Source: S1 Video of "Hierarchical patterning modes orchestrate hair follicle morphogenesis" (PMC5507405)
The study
The authors culture pieces of back skin from mouse embryos, at about the stage when hair follicles begin to form, and film or stain them to ask how signalling between cells and cell movement contribute to the spacing of follicles. Some skins are treated with signalling proteins or inhibitors.

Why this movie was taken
It is the untreated condition (label "Control"), used to follow cells in the dermis, the layer under the epidermis. The skin is a dorsal explant from an E13.5 embryo carrying TCF/Lef::H2B-GFP, a WNT/β-catenin reporter that puts GFP in nuclei. Green is therefore nuclei; at E13.5, before hair patterning, the paper reports it specifically in dermal cell nuclei. Single panel, live confocal imaging, 20X objective. Printed clock 00:00 to 36:00 h over 217 frames, which works out at about 10 min per frame. Scale bar 100 µm. Whether each frame is a projection or one plane is not stated in the caption.

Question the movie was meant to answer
How do the labelled cells move, and does their arrangement change over the culture period, and if so when and where?

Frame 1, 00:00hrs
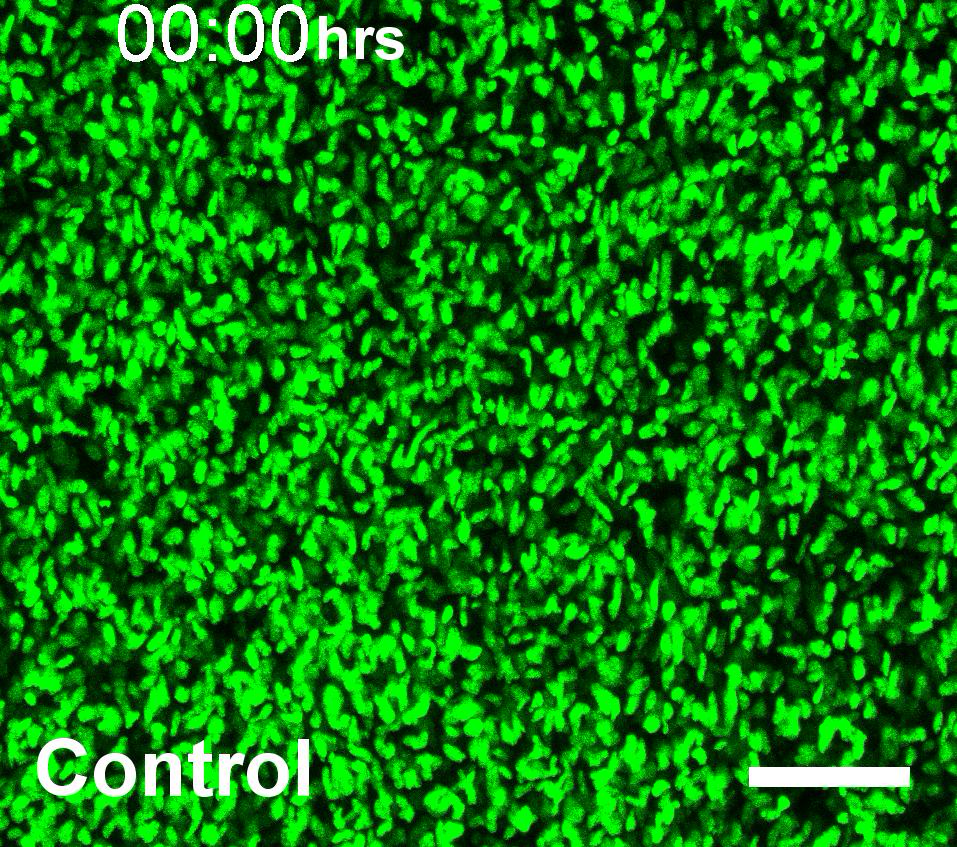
The dermis of embryonic back skin is a loose mesenchyme: fibroblast-like cells lie in matrix under the epidermis and can crawl, divide and exchange neighbours. In mouse skin generally, epidermal WNTs stabilise β-catenin in the upper dermal cells, and follicles later arise where an epidermal placode pairs with a dermal condensate, with FGF, BMP and other signals tuning where that happens. Here TCF/Lef drives H2B-GFP, so each labelled nucleus marks a cell that has responded to WNT/β-catenin. Because H2B-GFP is long-lived, it reports recent history as well as current signalling, and it doubles as a tracking label. The untreated explant tests whether these cells stay dispersed or gather, and whether any gathering comes from movement, division or local reporter induction.

At the start the dermis is unpatterned. WNT-responsive cells fill the whole field, with no regularly spaced clusters. Their nuclei, roughly 10–15 µm long, are mostly oval to elongated and point in many directions, as expected of mesenchyme. Brightness differs between neighbours, probably reflecting both reporter level and depth. The few small gaps, some tens of micrometres wide, may hold unlabelled cells, vessels or matrix; nothing yet marks them, or the tighter groups, as future follicle sites. Movement cannot be judged from one frame.

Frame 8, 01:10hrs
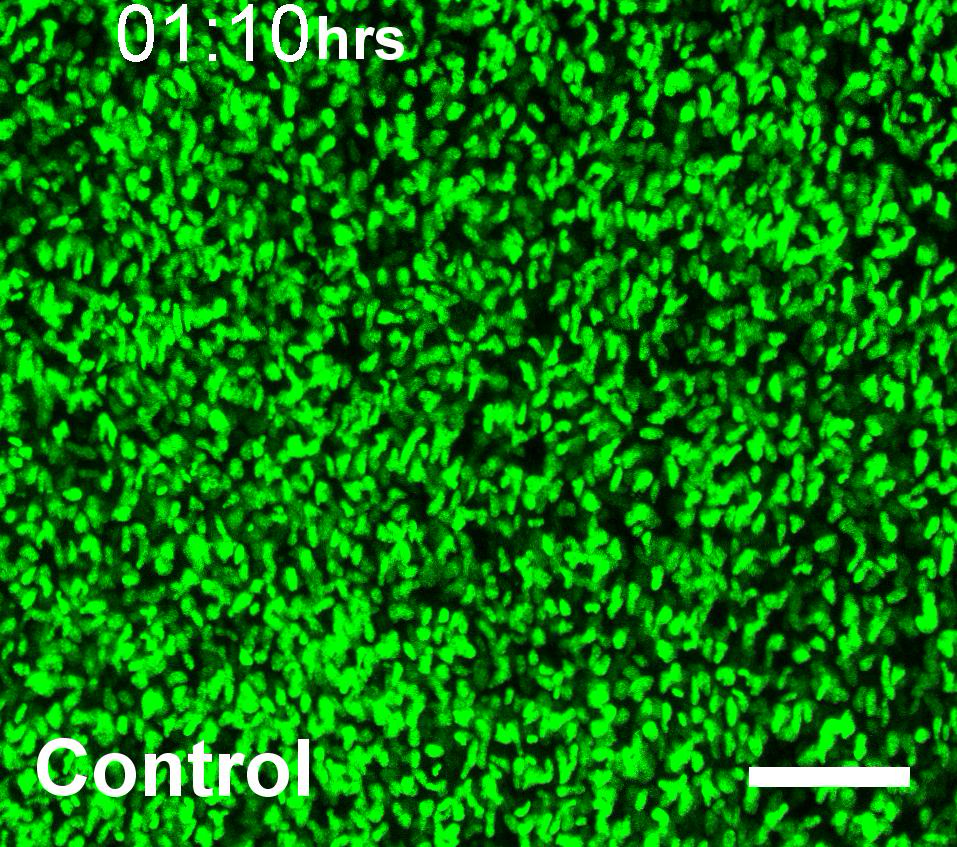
The dermal cells are rearranging locally while the tissue as a whole stays unpatterned. Over 70 minutes, neighbouring nuclei change their spacing and orientation. The gap among cells in the upper right has partly filled, while small new gaps have opened nearer the middle. These gaps are therefore not fixed landmarks. The likely cause is fibroblast-like crawling through loose matrix, with cells turning and slipping past one another, but a small drift in tissue depth could also swap nuclei in and out of view. No shared direction of travel is evident.

One tight group, in the upper right, persists and opens into a ring roughly 30 µm across around an unlabelled centre. A smaller ring appears near it later. The cells may be surrounding a vessel or other non-responding cells, or the arrangement may be chance; with no regular spacing across the field, it is too early to call either a dermal condensate. Reporter-positive nuclei remain widespread, giving no sign that WNT/β-catenin response has become restricted to particular sites.

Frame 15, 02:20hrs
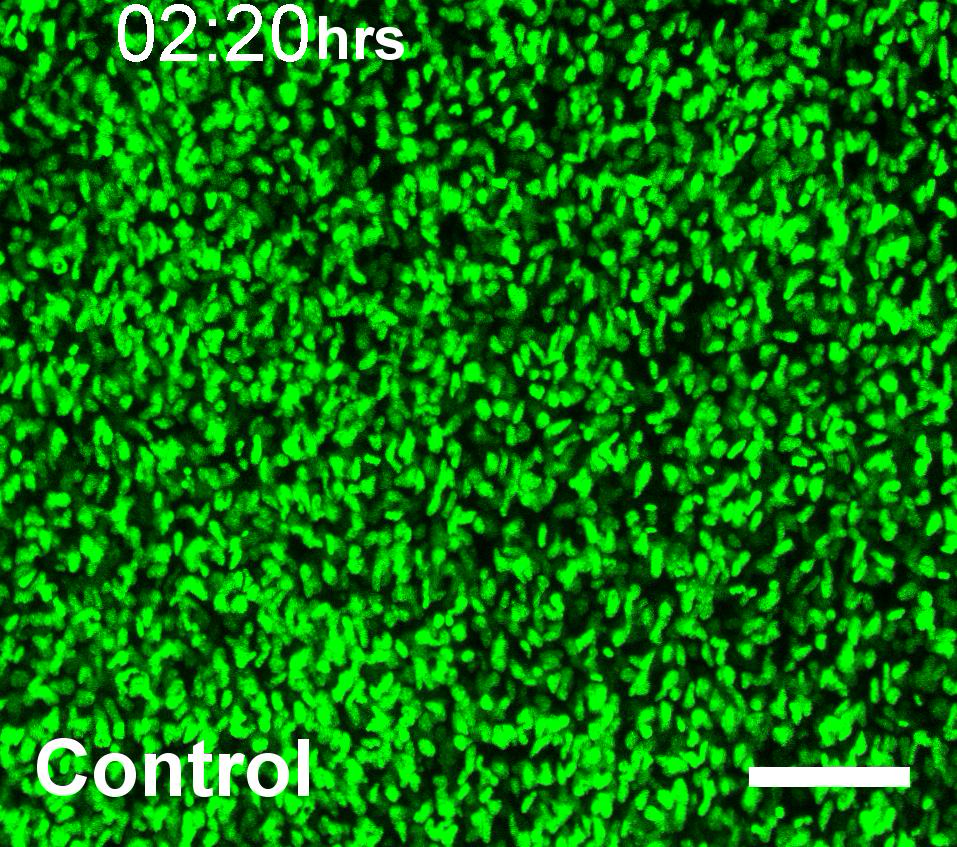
The dermal cells keep exchanging neighbours without gathering, so the mesenchyme is still unpatterned. The gaps that had opened near the middle narrow by about 01:40 and are smaller again by 02:00–02:20, while other narrow spaces persist or open nearby. Cells probably crawl into spaces in the loose matrix. New reporter induction is a less likely source of these nuclei, because they are already bright when they appear. A sudden shift in imaged depth is also unlikely, since the cells turn over no faster between 01:40 and 02:00 than in the steps before and after; a slow drift in depth could still contribute.

The upper-right rings have lost their open centres, leaving only irregular groups. This weakens the earlier suggestion that they surround a stable vessel, and favours chance, short-lived arrangements over early condensates. WNT-responsive nuclei still fill the dermis, with no evenly spaced clusters and no shared direction of travel. Any signal that will position follicles is therefore not yet visibly directing these cells.

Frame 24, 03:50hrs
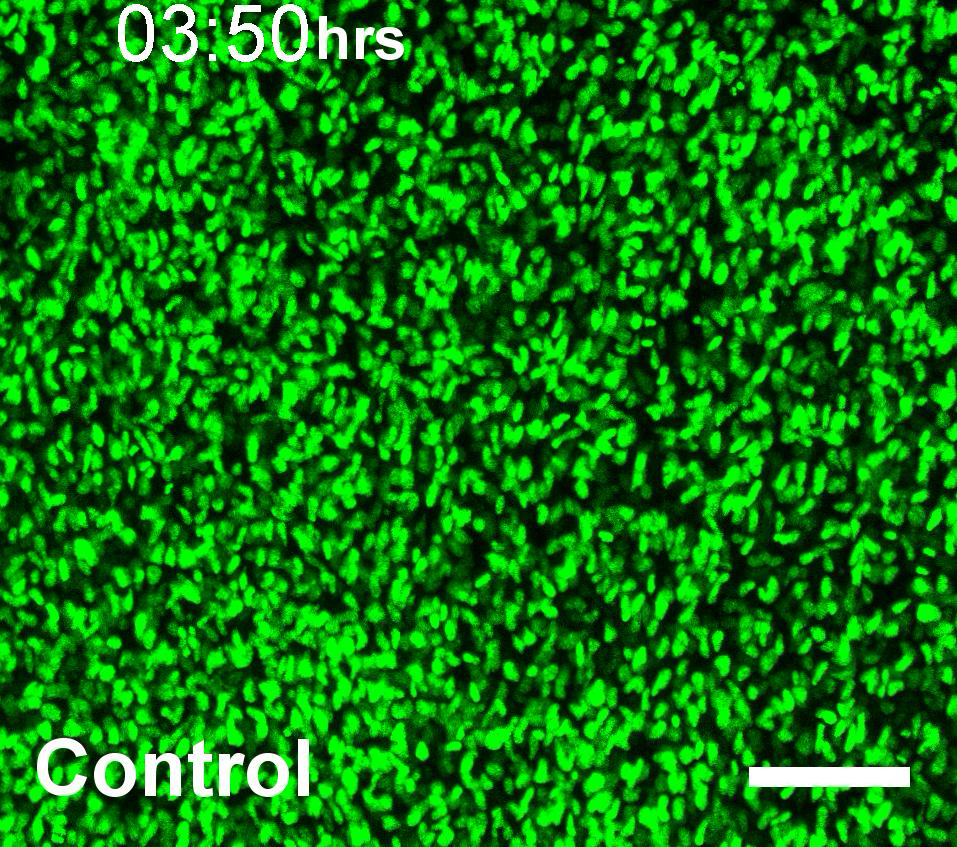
The dermal cells continue to shuffle locally without building any larger structure, so nearly four hours into culture the mesenchyme remains unpatterned. In the upper right, labelled nuclei change spacing and angle over 90 minutes, yet one unlabelled gap stays recognisable and only narrows by 03:40–03:50. Some spaces therefore last longer than the earlier, quickly filled ones. This fits slow, poorly directed crawling, in which cells jostle more than they travel, although cells passing between depths would look similar.

A cell beside this gap divides. Its large nucleus shrinks at 03:40 to a short, bright body of condensed chromatin, and by 03:50 this has split into two parallel bars about 13 µm apart, as in anaphase. Division is therefore under way in the dispersed mesenchyme and adds cells to it, with no sign yet that it favours particular sites.

A tight group of overlapping nuclei in the upper left becomes more distinct from about 03:20, but it has no matching neighbours at regular distances. WNT/β-catenin-responsive cells still occupy the whole dermis, so neither the reporter nor cell position yet marks follicle sites.

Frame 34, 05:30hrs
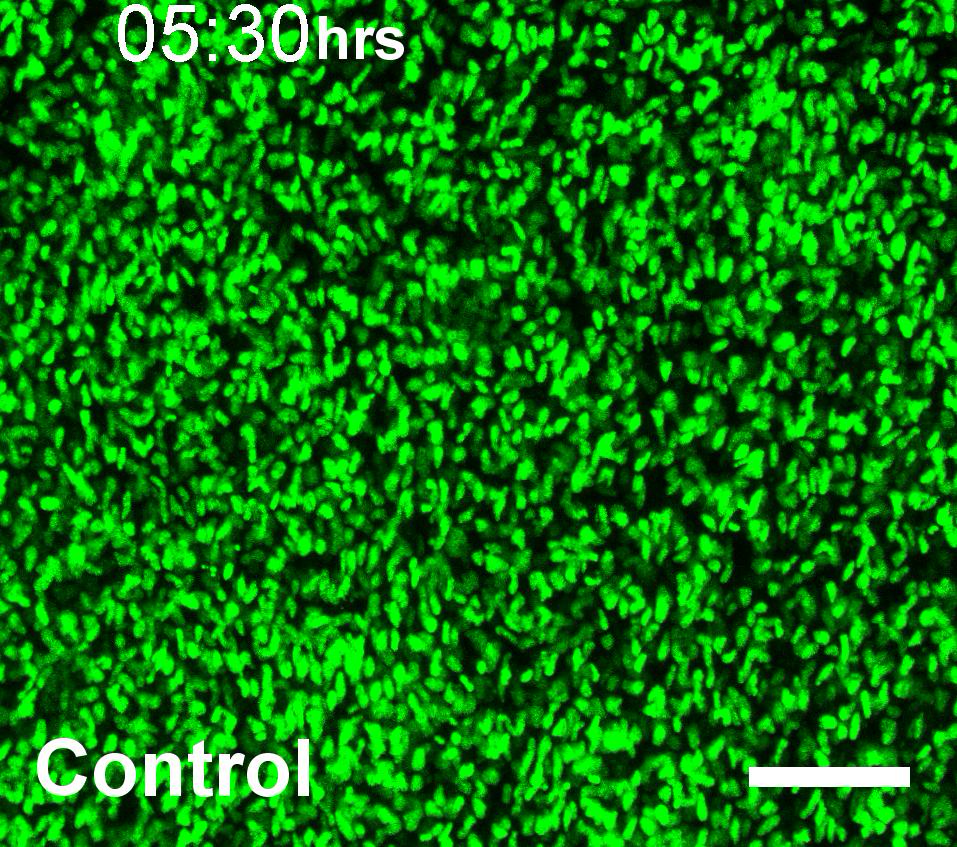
The dermal cells still mostly jostle in place, but a few local differences in density now last longer than the earlier chance arrangements. The tight upper-left group noted from 03:20 is still recognisable at 05:30, and a second crowded patch near the upper-right edge becomes clearer from about 04:40. Around them, nuclei turn and change neighbours, and nuclei followed from hour to hour show no net movement toward either patch, so neither can yet be called a condensate.

Just above the centre of the field, a region roughly 40 µm across holds only faint, blurred nuclei from about 04:40 onward. Bright cells may have crept aside, or the tissue may have shifted so that deeper or shallower cells, perhaps reporter-poor epithelium, lie there. Loss of WNT response is a weaker explanation, because stable H2B-GFP should fade slowly.

The two chromatin bars beside the upper-right gap separate further by 04:00 and relax into ordinary oval nuclei by about 04:30, so that division produced two daughters that rejoin the mesenchyme. Labelled cells remain widespread, with no regular spacing.

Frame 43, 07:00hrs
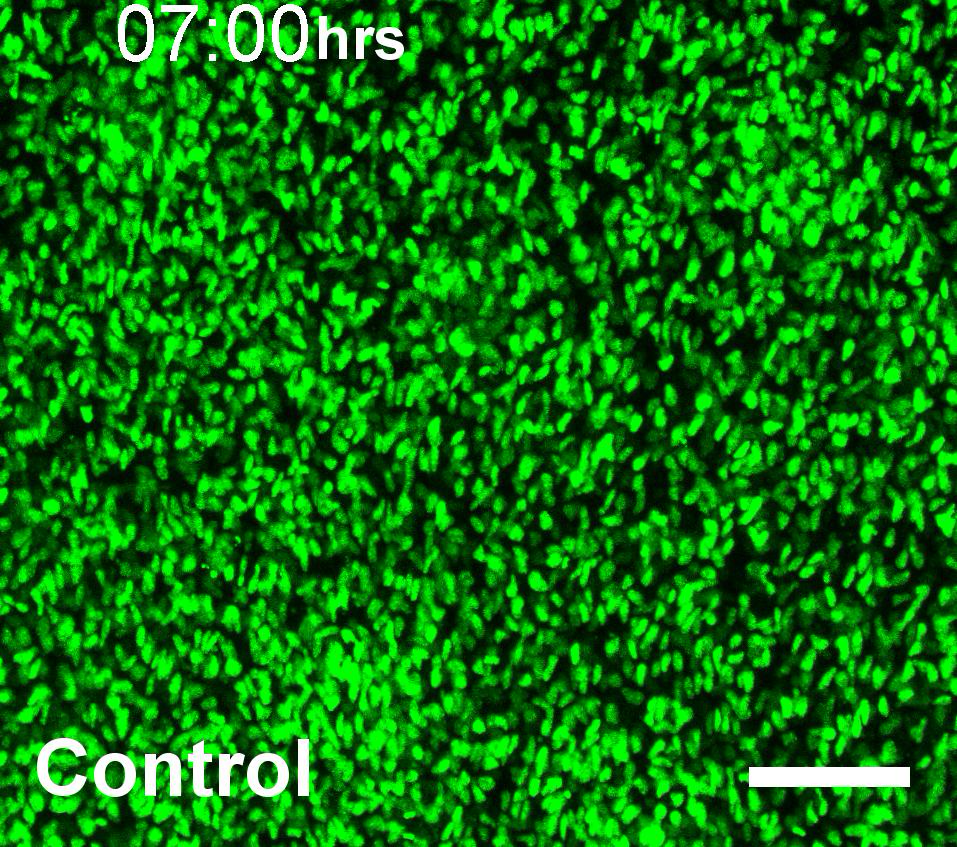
The dermal cells are beginning to show uneven density that persists while individual cells keep moving. The crowded upper-right patch stays recognisable for the whole 90 minutes and looks fuller by 07:00, although nuclei within and around it turn and change neighbours. The upper-left group also persists, but looser. A third patch, left of centre near the bottom, was already crowded at 05:30 and remains so at 07:00. Nuclei followed within about 40 µm of the emerging sites now edge inward by nearly 1 µm per hour on average, which they did not do before 05:30. The bias is small against the 2–3 µm each nucleus wanders in an hour, so it cannot be seen as streaming, but it suggests that a weak local attractant or stickier contacts are starting to act.

The faint region above the centre is now partly occupied and bordered by bright, overlapping nuclei, so it was not a lasting loss of WNT response; crawling or a depth shift explains it better. The three patches lie roughly 400 µm apart, a possible early hint of spacing, but their edges are vague and labelled cells still fill the ground between them. None can yet be called a condensate.

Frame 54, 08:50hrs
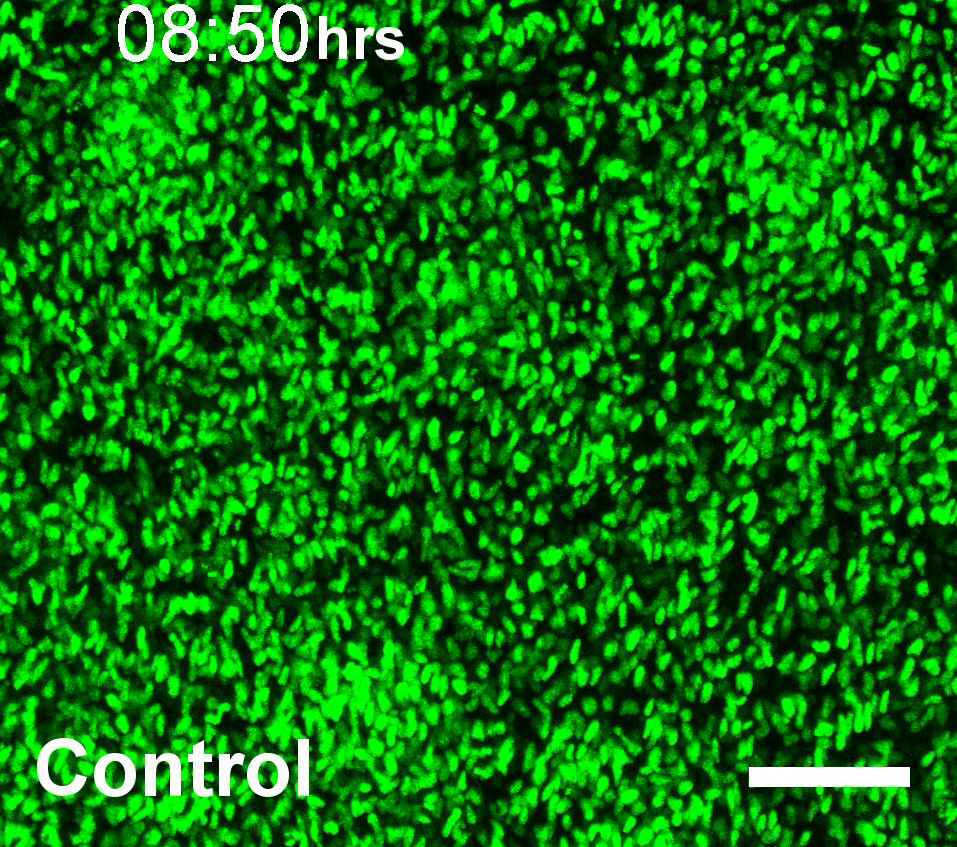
The dermal cells are now gathering, and movement contributes: density differences that merely persisted before are becoming more compact foci. The upper-right patch draws in from a loose area about 100 µm wide to a tighter core of overlapping nuclei by 08:30–08:50. The upper-left group, looser at 07:00, fills in from about 08:00, and the lower patch left of centre stays crowded. Nuclei followed within 70 µm of the foci drift inward at about 1 µm per hour, more weakly out to about 110 µm, while nuclei around other points of the dermis show no such convergence. A local attractant or adhesion that biases an otherwise random crawl would do this. Division or rising reporter could still add to the brightness.

A fourth, weaker crowd just above the centre, where the field was faint earlier, persists and nuclei converge on it too, although it is not yet compact. The three stronger patches lie about 400 µm apart, with the weaker one 215–260 µm from each. This strengthens the hint of spacing, and early condensates are now plausible, but WNT-responsive cells still fill the ground between and the inward bias is too small to appear as a stream.

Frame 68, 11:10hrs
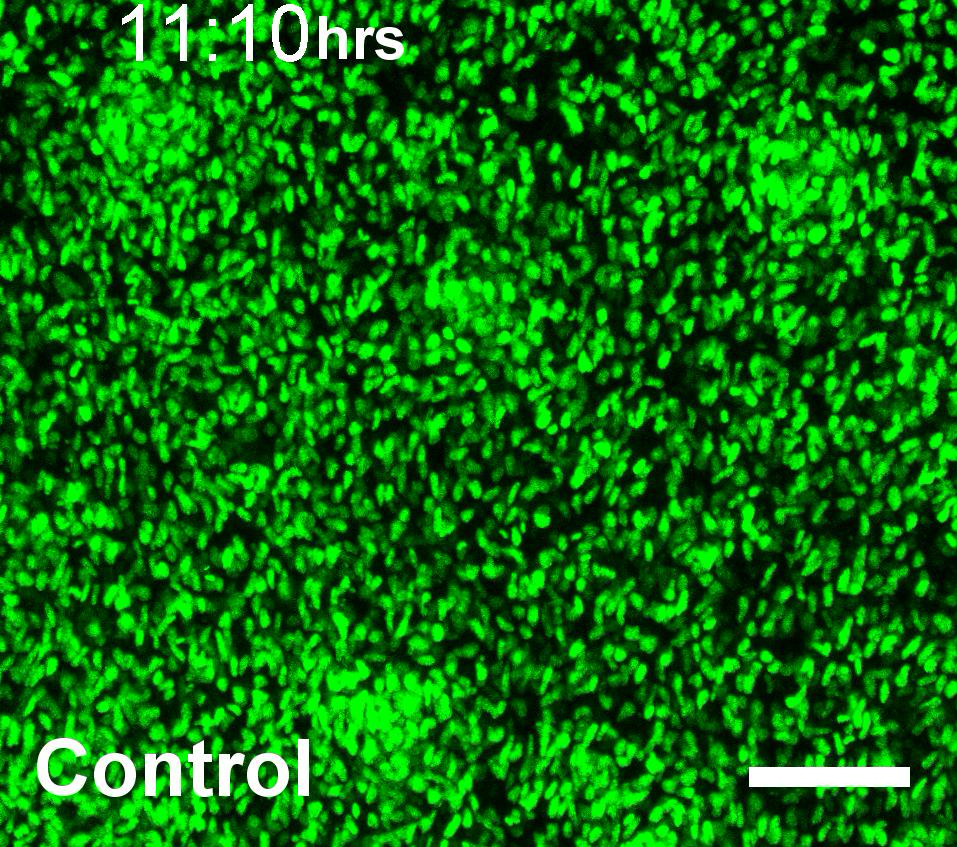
The dermal cells are condensing into discrete clusters, and the weak crowd above the centre, not yet compact at 08:50, now joins the other three. It becomes a compact core from about 09:40 and stays recognisable through 11:10. The upper-right cluster rounds up by 10:00–10:20 to roughly 60–70 µm across, with a clearer edge. With the central focus included, nearest neighbours lie about 210–260 µm apart, so these are now likely early dermal condensates.

Nuclei near all four sites keep drifting inward, by 0.5–0.9 µm per hour within 70 µm, while those around still-open ground do not. This fits local attraction or adhesion that biases and captures wandering cells, rather than long-range streaming; in other mouse skin explants, condensate cells more than 30 µm out also migrate toward the centre (PMC6107334). The ground between clusters does not empty, since its nuclei are as numerous as before, so recruitment draws on near neighbours or is replenished.

Below the upper-right cluster, one nucleus condenses at 10:40, splits into two parallel bars at 10:50 and gives two separate daughters at 11:00. Another divides between clusters at 09:40. Division in the ground could help keep it populated; with overlapping bright nuclei inside the clusters, division there cannot be excluded.

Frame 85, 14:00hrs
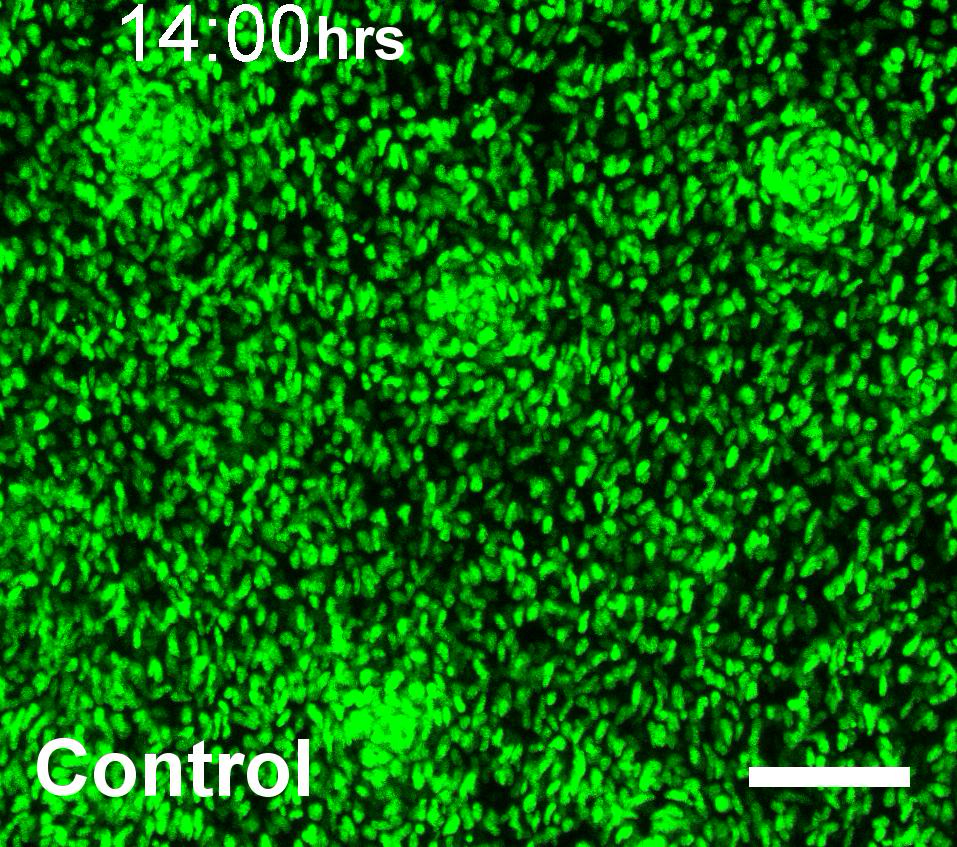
The dermal cells are consolidating the four existing clusters rather than starting clearly separate new ones. The central focus changes most: its small core fills out from about 12:10 to a rounded group roughly 65 µm across, and the upper-left group acquires a clearer, rounder edge by 14:00. The lower cluster keeps a dense core. All four hold their positions, still about 220–265 µm from the centre to each neighbour, which strengthens their reading as early dermal condensates. The inward drift of nearby cells falls to about 0.2–0.4 µm per hour, as expected if the main recruitment slows once cores are crowded.

Nuclei around all four clusters now lie along the circumference more than elsewhere in the dermis. The upper-right cluster shows this best, with nuclei circling a sparser middle at 12:10–13:00 that is fuller by 14:00. Cells may be wrapping around and packing against the core as they are retained there, through adhesion or contraction, although a depth shift could also fill the middle. The ground between this cluster and the central one holds as many nuclei as before, so WNT-responsive cells are not visibly depleted there.

